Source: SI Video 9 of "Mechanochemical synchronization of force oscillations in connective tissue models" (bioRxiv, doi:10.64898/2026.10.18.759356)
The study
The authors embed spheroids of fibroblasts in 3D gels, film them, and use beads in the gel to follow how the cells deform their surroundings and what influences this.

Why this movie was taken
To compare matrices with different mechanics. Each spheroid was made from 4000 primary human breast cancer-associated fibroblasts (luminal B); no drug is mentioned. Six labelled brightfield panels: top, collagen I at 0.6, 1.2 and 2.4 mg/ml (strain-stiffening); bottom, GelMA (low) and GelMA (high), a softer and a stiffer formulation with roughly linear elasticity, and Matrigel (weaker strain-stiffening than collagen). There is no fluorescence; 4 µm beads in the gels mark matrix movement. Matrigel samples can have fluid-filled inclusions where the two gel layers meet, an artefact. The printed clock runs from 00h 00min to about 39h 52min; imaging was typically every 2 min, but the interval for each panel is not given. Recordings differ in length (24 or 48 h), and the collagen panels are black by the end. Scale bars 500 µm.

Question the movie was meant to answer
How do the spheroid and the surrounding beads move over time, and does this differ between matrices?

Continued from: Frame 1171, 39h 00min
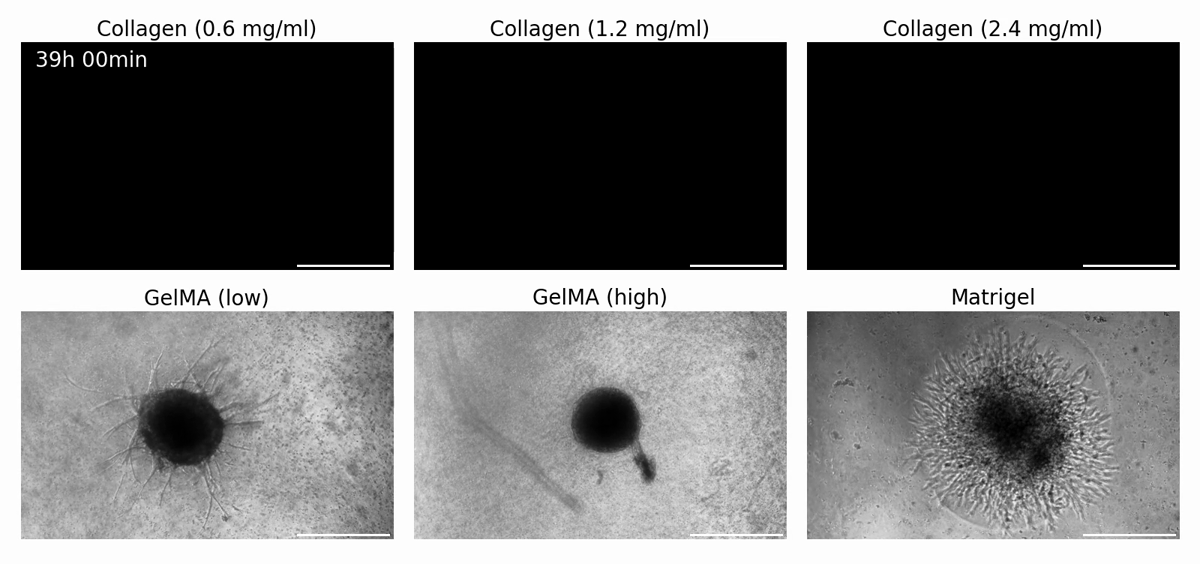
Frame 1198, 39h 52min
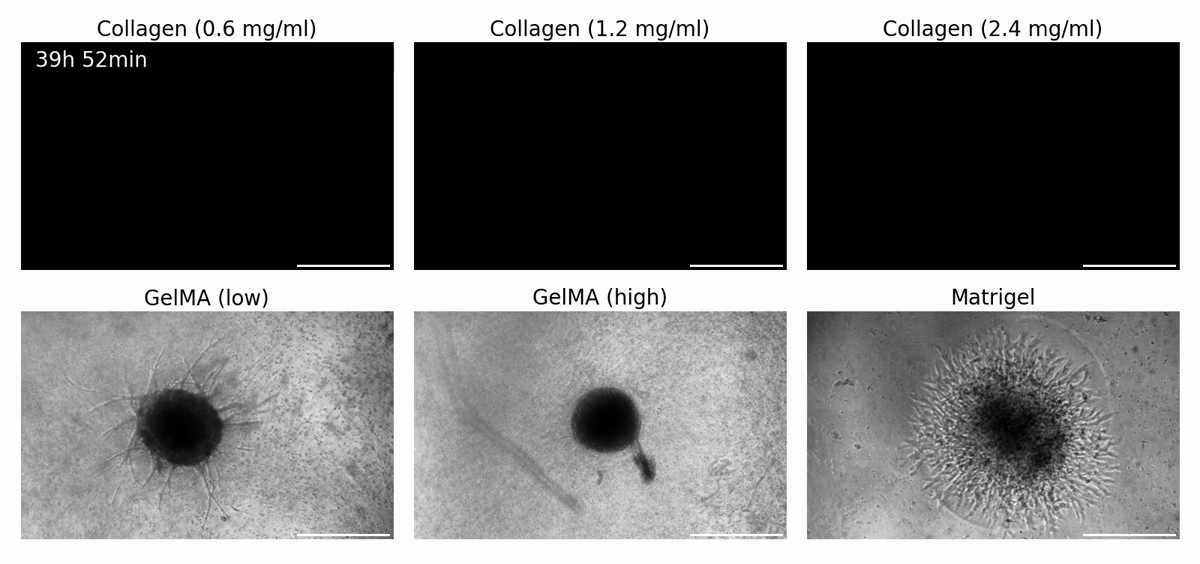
The fibroblasts continue in the same state over these last 52 minutes, with no new behaviour. In Matrigel, individual processes shift slightly, but any net advance is near the resolution limit, as expected from the earlier pace of 10–20 µm per hour. The core remnants stay patchy, and outlying particles hold still. Long processes persist around the compact core in soft GelMA, and stiff GelMA remains smooth.

Across the recording, three behaviours proved separable: net hauling, rhythmic contraction and invasion. Cells in the two softer collagens drew in distant matrix within hours; those in 2.4 mg/ml drew in little, but cells in all three collagens pulsed about every 20–25 min from about 6 h to the end of their recording. In Matrigel and GelMA no such beat was visible, even though Matrigel cells invaded extensively and tugged on particles at their tips. Soft GelMA allowed sparse, late invasion, and stiff GelMA none. Strain-stiffening may help both to carry force far and to couple cells into a rhythm, but ligand type, pore size, degradability and the Matrigel inclusion also differ. With one spheroid per matrix and displacement rather than force recorded, mechanics alone cannot be assigned as the cause.

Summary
Cancer-associated fibroblasts probably grip the matrix through integrins and pull with actomyosin. In collagen they hauled the gel in from the first minutes and then, regularly from about 6 h, in pulses: roughly every 20–25 min the gel recoiled outward on all sides within minutes and was drawn in again. Recoils were about 3–5 µm in 0.6 and 1.2 mg/ml and 1.5–2 µm in 2.4 mg/ml, and continued until the recordings ended at 24 h. Tracked particles came in by about 380 µm in 0.6, 210 µm in 1.2 and only 30 µm in 2.4 mg/ml. In 1.2 mg/ml net inflow fell steadily and almost stopped by 24 h, though pulsing did not. Processes were sparse in 0.6, a thick crown in 1.2 and a fine, dense fringe in 2.4 mg/ml.

In Matrigel a fluid-filled inclusion grew from the rim and pushed nearby beads outward; processes appeared from about 12 h and became an advancing crown, while the core thinned to patchy remnants by 39 h 52 min. Soft GelMA permitted sparse, slender processes from about 15 h around a compact core. Stiff GelMA cells showed no clear protrusion. None of these three gels pulsed visibly.

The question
Yes for motion, no for its cause. Beads moved inward with synchronised outward recoils in all three collagens (best followed between 6 and 24 h), outward near the Matrigel inclusion, together with the spheroid in soft GelMA, and hardly at all in stiff GelMA. The contrast holds when uniform drift is removed, including the roughly 120 µm shift of the 0.6 mg/ml spheroid. Within the Matrigel inclusion, cells drew in particles at their tips after 24 h, so some local traction exists. With one spheroid per matrix, no force measurement, a Matrigel inclusion and different ligands, the movie does not show that strain-stiffening causes the difference.

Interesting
1. Thousands of cells relax and contract nearly in step, only in collagen. Similar twitches are known from luminal B spheroids in collagen (PMC7192581). Strain-stiffening feedback, ligand type or cell-cell signals could set the rhythm. I am confident of the pulses, not of the cause. Test: image calcium and myosin activity with beads, block myosin II or gap junctions, and compare linear and strain-stiffening gels bearing the same ligand.

2. Pulsing, net hauling and invasion separate: 2.4 mg/ml cells pulse and invade with little net displacement, and 1.2 mg/ml cells pulse on after net inflow stops. The plateau is therefore a balance of contraction and recoil, not rest. I am confident of the timing. Test: calculate forces from measured gel mechanics, and cut the matrix late to see whether tension persists.

3. The Matrigel aggregate dispersed, whereas soft GelMA released sparse processes from a compact core. Matrigel may favour loosening of cell-cell contacts, or the inclusion may give cells room; flattening could explain part of the core thinning. Test: track labelled nuclei and N-cadherin in 3D, in inclusion-free gels.

